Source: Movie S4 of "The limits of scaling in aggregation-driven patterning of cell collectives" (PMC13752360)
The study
The authors dissociate presomitic mesoderm (PSM) tissue from E9.5–E10.5 mouse embryos, culture the cells on fibronectin-coated areas of defined size, and use imaging, inhibitors and mathematical modelling to ask how the expression pattern of the posterior marker Brachyury (T) depends on the size of the system.

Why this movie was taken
It shows cells in large wells (2 mm × 1.5 mm), where edge effects are expected to be negligible, to provide measurements for the model. Cells carry a T reporter and are pooled from 8 embryos; no drug treatment is mentioned. Top: T reporter channel (blue), tiled from non-overlapping images, so tile seams may show. Bottom: the processed density field of T+ (high-T-expressing) cells for the same well, on a grid; darker orange is higher density (colour bar 0 to 0.025, units not printed). One frame every 5 min; the printed clock runs 00h00 to 15h55, and its zero relative to dissociation is not stated. The printed scale bar reads 500 µm, although the caption says 100 µm.

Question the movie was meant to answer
How does the spatial distribution of T reporter signal and of T+ cells change over time in a large well, if at all, and over what length scale?

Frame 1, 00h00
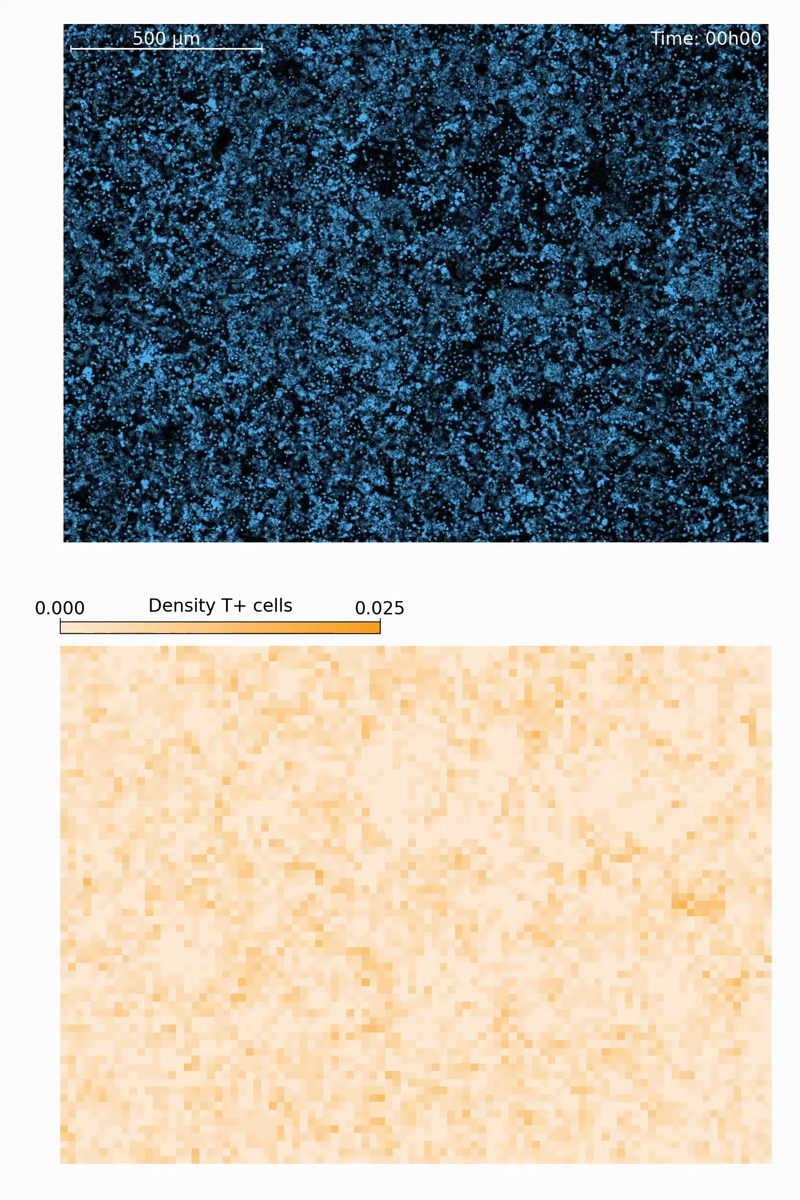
Presomitic mesoderm is the unsegmented tissue that feeds somite formation at the embryo's tail end. Brachyury (T) is a T-box transcription factor that marks its posterior, immature state; in the embryo, Wnt and FGF signalling sustain T near the tailbud, and cells lose it as they mature anteriorly. Dissociating and pooling tissue from eight embryos erases that axis, so neighbours no longer share a positional history. Plated on fibronectin, the cells can attach, crawl, adhere to each other and exchange signals. The experiment asks whether they rebuild T-high and T-low territories by themselves, and whether the spacing is intrinsic when boundaries are far away.

At clock zero the population looks mixed. Bright reporter cells, many compact and point-like, probably still rounded after plating, lie among dimmer ones across the whole well, with a few cell-poor or T-low gaps that this channel alone cannot tell apart. The T+ density field agrees: it is low and speckled, varying mostly from one grid square to the next, with only small denser clusters, the largest roughly 100–150 µm across by the printed bar, which fits the stated well size. Such clusters could be chance crowding or incompletely dissociated clumps; no regular large-scale pattern is evident yet.

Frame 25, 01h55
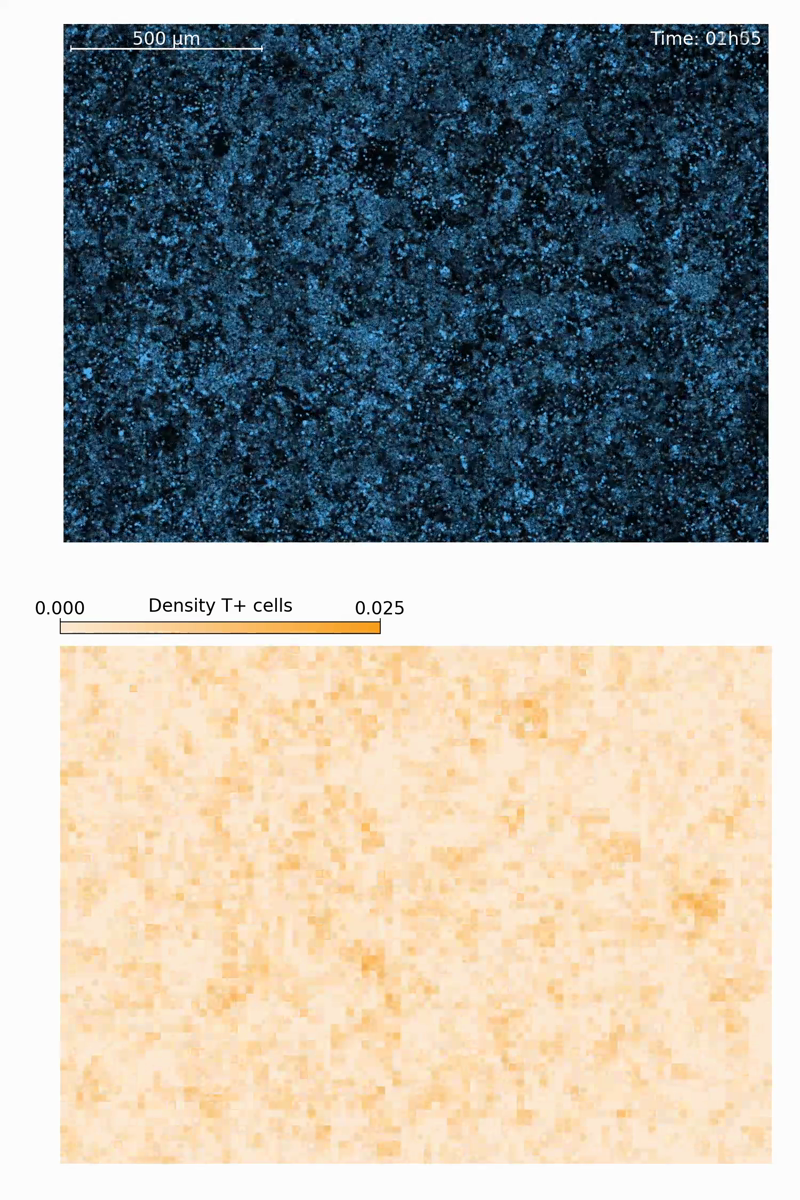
The cells are probably attaching and spreading on the fibronectin, turning a scatter of separate, compact cells into a more continuous layer. Bright reporter points gradually soften over the two hours, and dim signal fills much of the dark space between them, although the largest gaps persist. The reporter averaged over the well falls only about 3%, so most of this is redistribution of signal rather than T being switched off or bleached. Flattening of cells and nuclei would spread each cell's reporter over more area and lower its peak in just this way.

T+ cells largely stay where they were plated. The densest early cluster persists and strengthens, and a few others emerge over roughly 50–100 µm and stay in place. Overall T+ density rises slightly, but its patchiness relative to that rise hardly changes, so no general sorting is evident yet. Short-range crawling and adhesion could gather T+ cells, or neighbours could sustain one another's T; the field cannot separate these. The patches remain faint and irregular, with no clear spacing. The straight vertical steps in density are probably tile seams, not domain borders.

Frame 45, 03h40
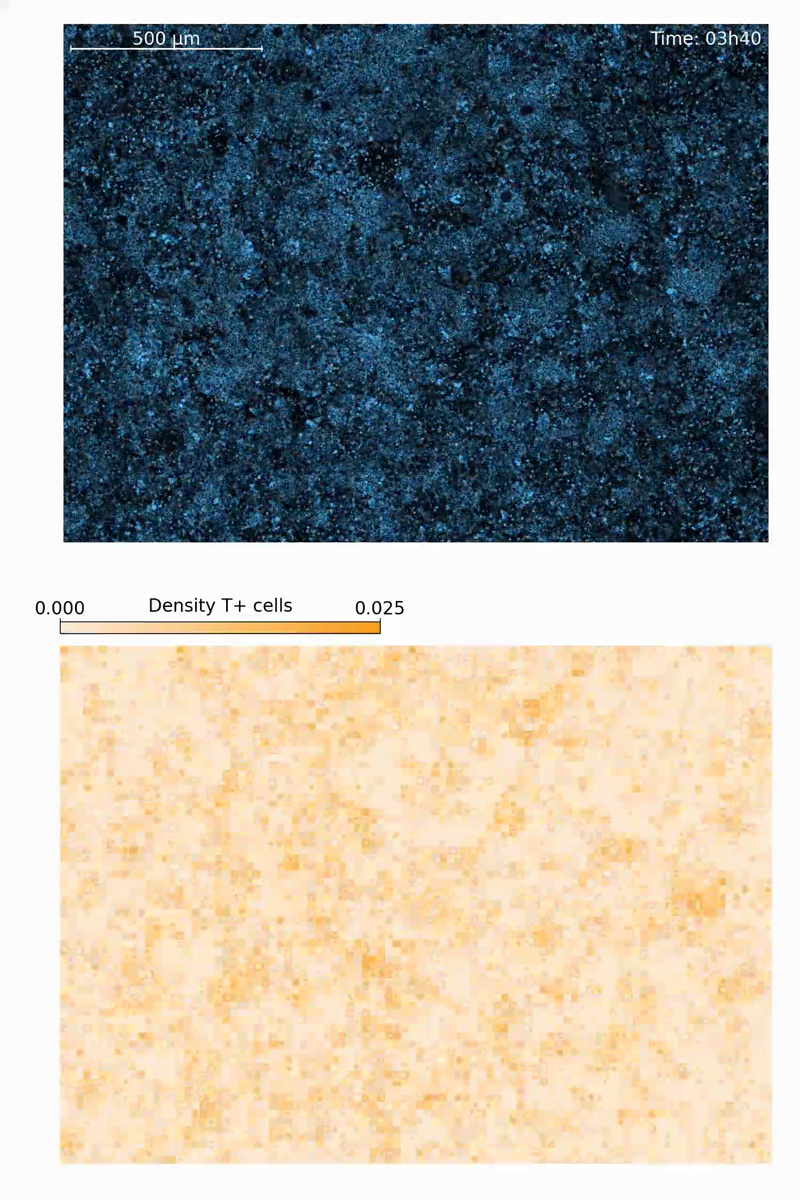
T+ cells are keeping local neighbourhoods rather than remixing. The densest cluster and several weaker ones hold their positions for the whole interval, and the reporter now shows a few of them as rounder, more coherent patches, roughly 100–150 µm across, against dimmer surroundings. The change is slow and continuous. If cells were crossing the well freely, these clusters should have blurred, so any sorting is probably by short moves and adhesion between neighbours. Local Wnt or FGF signalling could instead be holding T high where T+ cells are already crowded; without tracks or a total-cell marker, the movie cannot choose.

The T+ density rises across the whole well by about a fifth, even though the average reporter signal dips slightly. That is fast for division alone, so part of it is probably cells settling and spreading until more of them are detected as T-high. Patchiness relative to this rising average does not increase, so no regular spacing has emerged. Bright points keep softening into an even, dim layer, consistent with continued spreading, while the larger dark gaps narrow only slightly.

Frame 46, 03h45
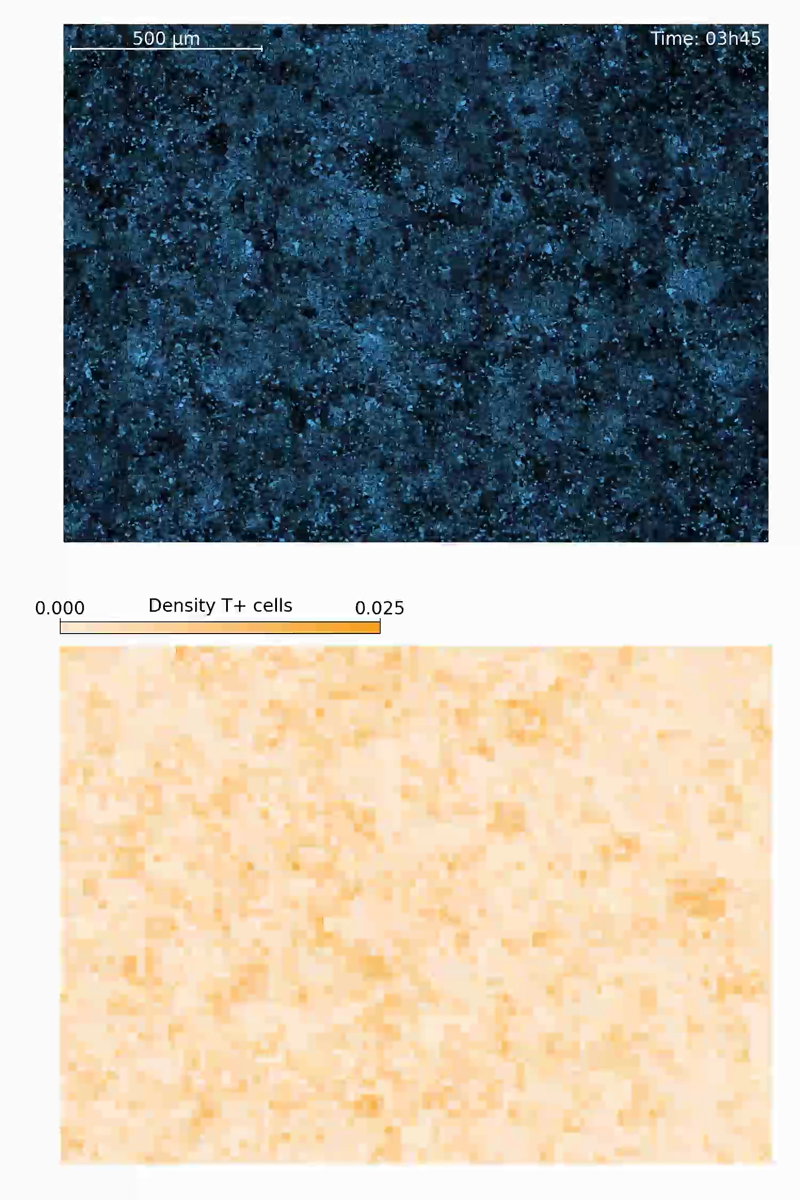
The T+ population does not visibly reorganise over these five minutes. The densest cluster and its weaker neighbours keep their positions, and the larger dark gaps stay open. That is expected: mesodermal cells in other cultures typically crawl at around a micrometre per minute or less, so a cell would move less than its own diameter, and reporter protein usually takes much longer than five minutes to build up or decay. Any sorting or signalling that shapes these patches must therefore be read over hours.

The fine reporter texture does become smoother abruptly, but the calculated density field smooths in the same step, which points to video encoding rather than simultaneous cell flattening or T loss. The earlier softening of bright points was gradual over hours and is still best read as spreading; this single step adds nothing to it. The persistence of the clusters is the firmer finding. There is still no regular spacing between T+ patches.

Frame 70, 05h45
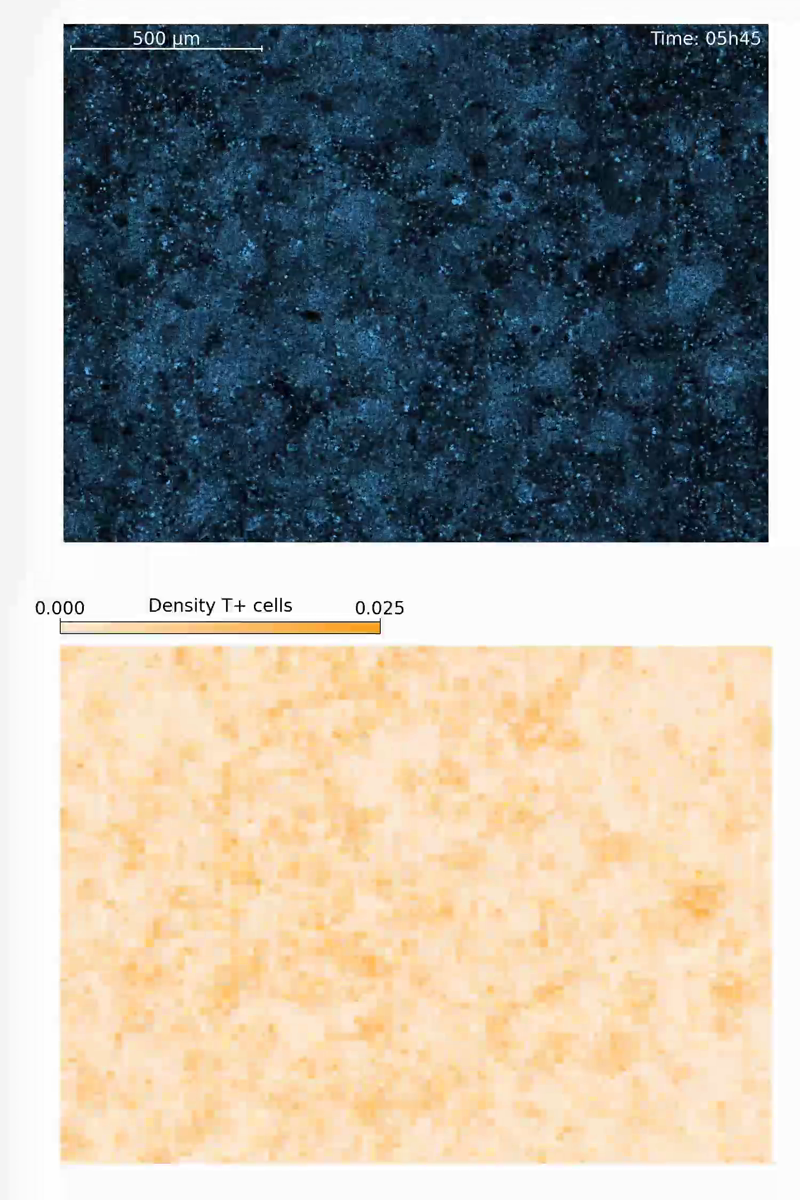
T+ cells are coarsening from fine clumps into broader neighbourhoods. Over these two hours, rounded patches of T reporter about 100–150 µm across become easier to distinguish from dimmer lanes, most clearly around the long-lived densest cluster, where several neighbouring patches now lie roughly 200–250 µm apart. The density field agrees weakly: its average is still creeping up, but contrast stays low and spacing is uneven across the well. Much of the fine-texture change coincides with an encoding refresh, so the persistence of the patches afterwards is the better evidence.

Because the main cluster stays in place, local rearrangement probably dominates over long-range migration. Adhesive sorting, or short-range signals that sustain T in crowded cells while it falls between them, could each produce this.

Two large dark gaps in the upper half partly fill, probably by cells spreading or crawling inward, though T induction there is possible. Where one of them fills, near the long-lived cluster, a smooth, dim T-low oval begins to stand out from its brighter neighbours. A few small, sharply dark holes persist and may be truly cell-free.

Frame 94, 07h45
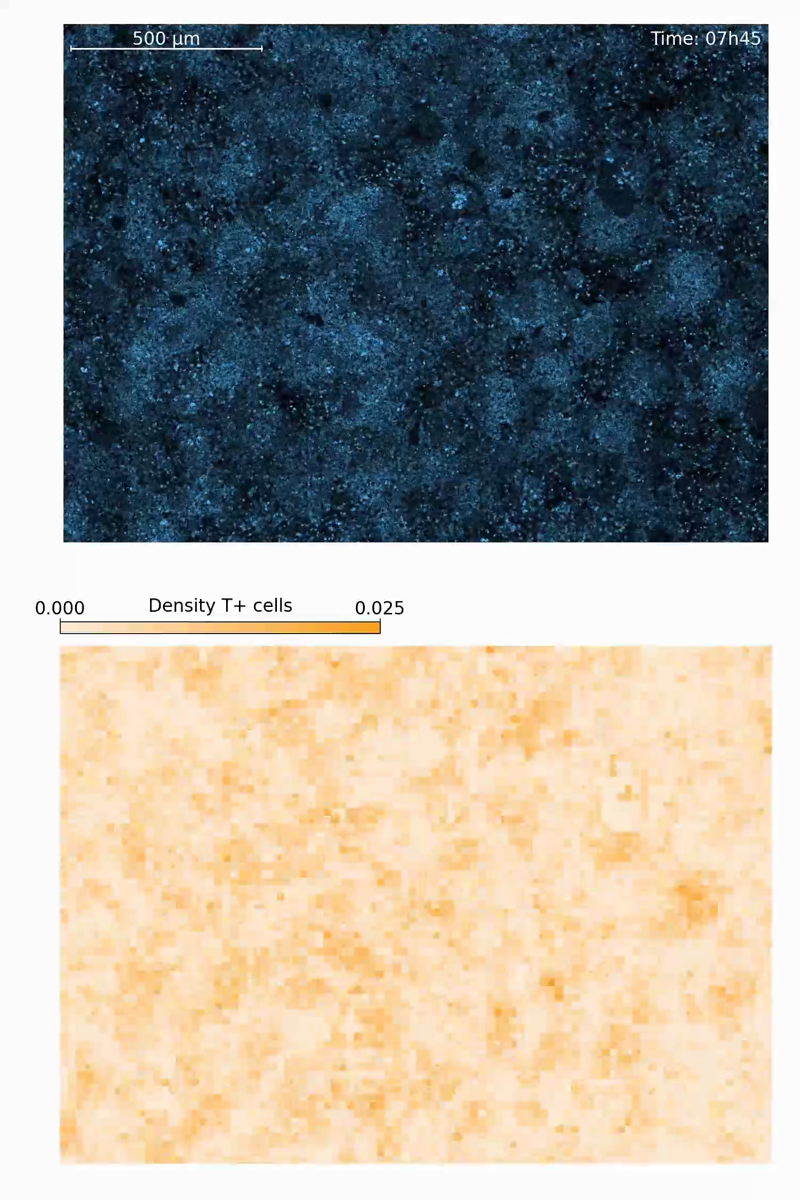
The T+ cells are slowly consolidating the neighbourhoods they already had rather than building new ones. The densest cluster stays in place, and several other patches, about 100–200 µm across, stand out better from the T-low lanes between them. The density field shows only a modest matching gain, with irregular spacing and blurred borders. Part of the gain in fine detail comes with another encoding refresh, so the persistent patches are the better evidence. Local sorting and neighbour-sustained T both still fit.

The clearer event is in the layer itself. The dim oval near the long-lived cluster becomes sharply outlined, roughly 80–100 by 140 µm, with a T+ patch along one side and low T+ density inside. It does not darken as its edge appears: its signal stays well above that of the darkest gaps, and the once-black gap next to it has filled to the same dim level. A compact group of T-low cells being bordered by brighter T+ neighbours is therefore more likely than a hole torn in the sheet, though a hole bridged by out-of-focus tissue could look similar. Smaller rounded dark areas nearby also become distinct.

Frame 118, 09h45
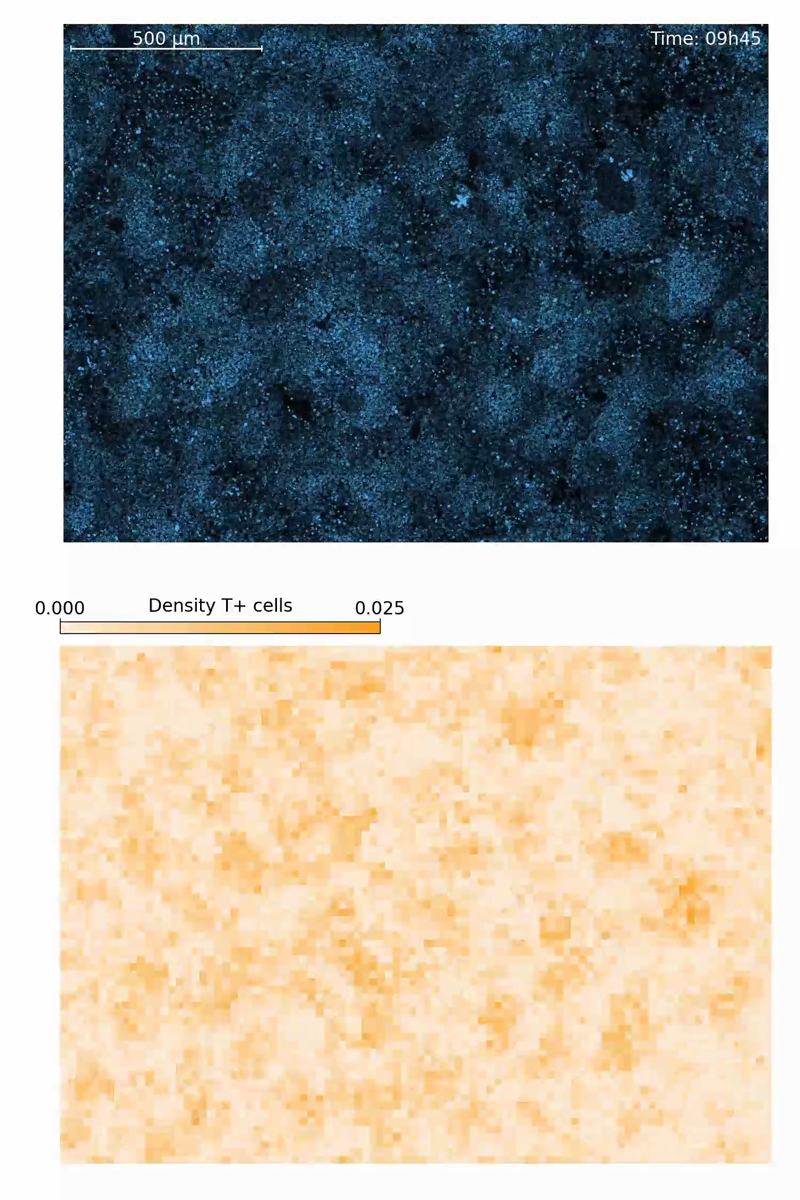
T+ cells are resolving more clearly into separate territories at sites already occupied. On the side of the well around the long-lived cluster, rounded patches about 100–200 µm across now stand in both the reporter and the density field, and the lanes between them become paler in density. Neighbouring patches there are roughly 180–330 µm apart, while elsewhere they remain broader, merged and irregular. This gradual gain in both readouts suggests local T+ enrichment alongside T+ depletion between patches, without wholesale merging. Sorting of T+ from T-low cells would do this, as would T maintenance within patches and loss between them.

The oval T-low area persists, so it is not a passing gap, whereas a small gap elsewhere closes. A very bright clump also appears beside the oval, and another nearby becomes more compact. Neither forms a strong T+ density peak, so they are probably rounded or dying cell aggregates rather than new T domains.

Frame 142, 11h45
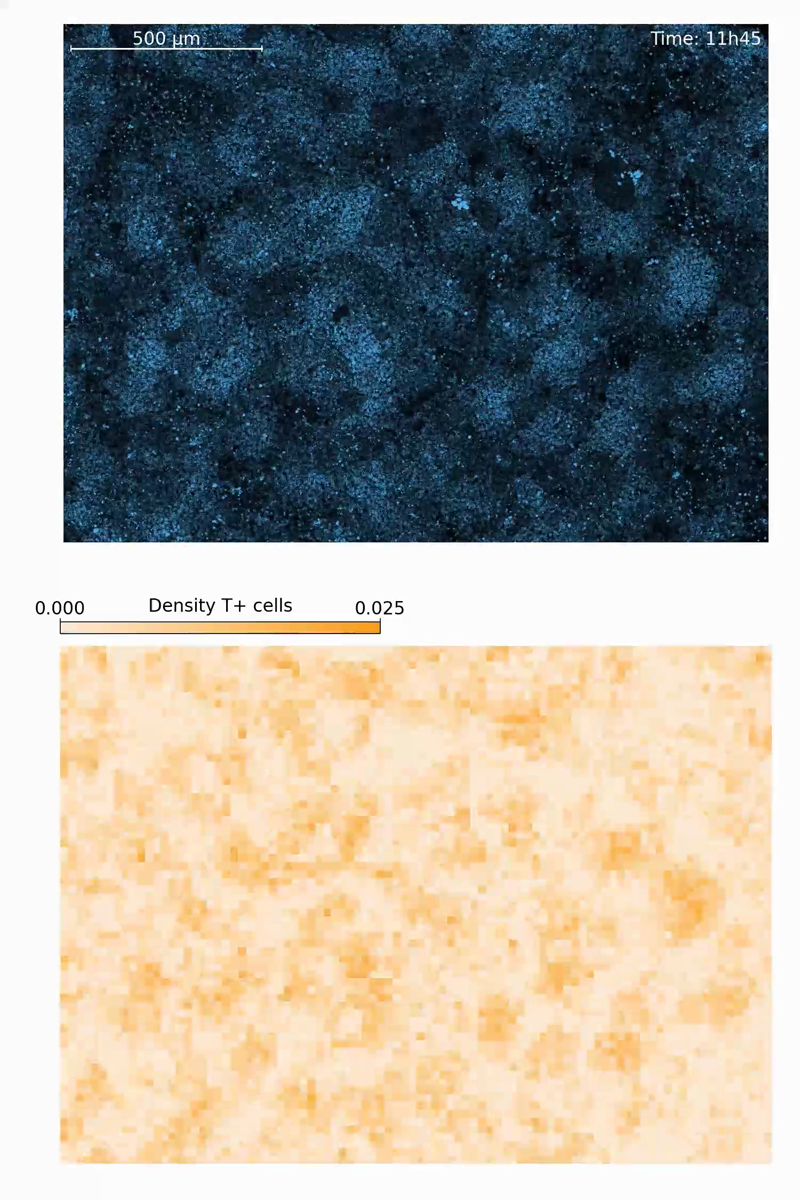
The T-high and T-low territories are now separating across much of the well, not just around the long-lived cluster. On the opposite side, reporter signal that was broad and merged at 09h45 gradually splits into distinct patches about 100–200 µm across, roughly 200–350 µm apart, as the lanes between them darken. One territory stays elongated, about 400 µm long, but it is not uniform: two bright lobes, each already a patch in earlier hours, sit either side of a dimmer saddle. Size and spacing are therefore still variable. The patches sharpen largely in place, which again argues against long-range migration.

The T+ density field follows less strongly: the long-lived cluster and nearby patches become more compact, but domains on the opposite side stay blurred. Graded T differences that only partly cross the T+ threshold could explain this mismatch. Darkening lanes fit T loss as cells mature, but T+ cells leaving the lanes by sorting would look similar.

A large dark gap in the lower half mostly fills with dim signal, probably through spreading cells, while the T-low oval persists.

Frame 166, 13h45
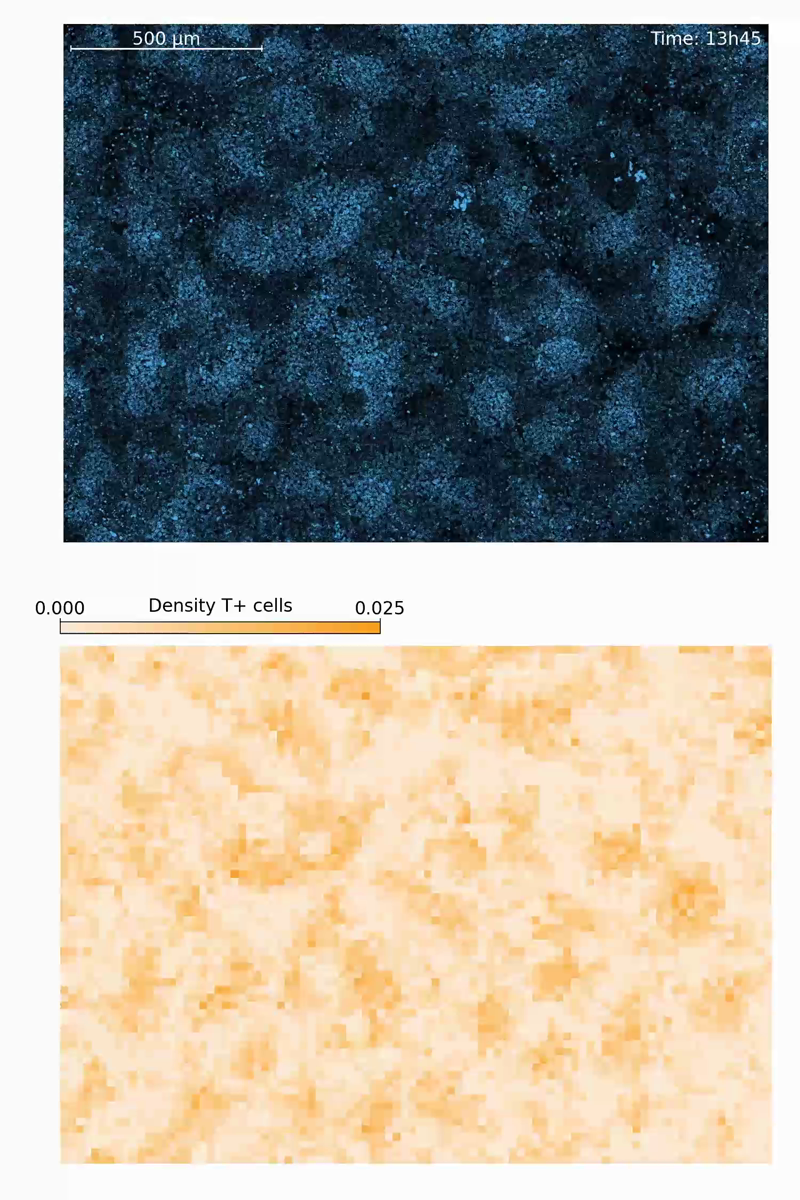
T+ territories are now nearly stable in position while their contrast keeps growing, so the pattern is being refined in place. The lanes lose signal, but territories such as the long-lived cluster also brighten slightly, so T loss between patches is not the whole story: T+ cells must be packing more densely there or making more reporter. Patches on the side opposite the long-lived cluster stand out more clearly in the T+ density field as well, reducing the mismatch noted at 11h45. Many domains remain about 100–200 µm across, with nearest neighbours roughly 160–330 µm away, though their shapes still vary.

The elongated territory changes internally: its existing saddle deepens into a T-low spot near the middle from about 12h45, which persists as a pale core, roughly 60–80 µm wide, ringed by T+ cells. Local T loss could be separating the two lobes again, but cells opening a gap or piling out of focus would look similar. Meanwhile the lane between two patches beside the long-lived cluster starts to fill with T signal.

A dark, sharp-edged lane also opens beneath the long-lived cluster, while a small gap beside another T+ patch shrinks. Cell spreading and tissue contraction therefore probably continue alongside T patterning, and darker lanes need not mean T loss alone.

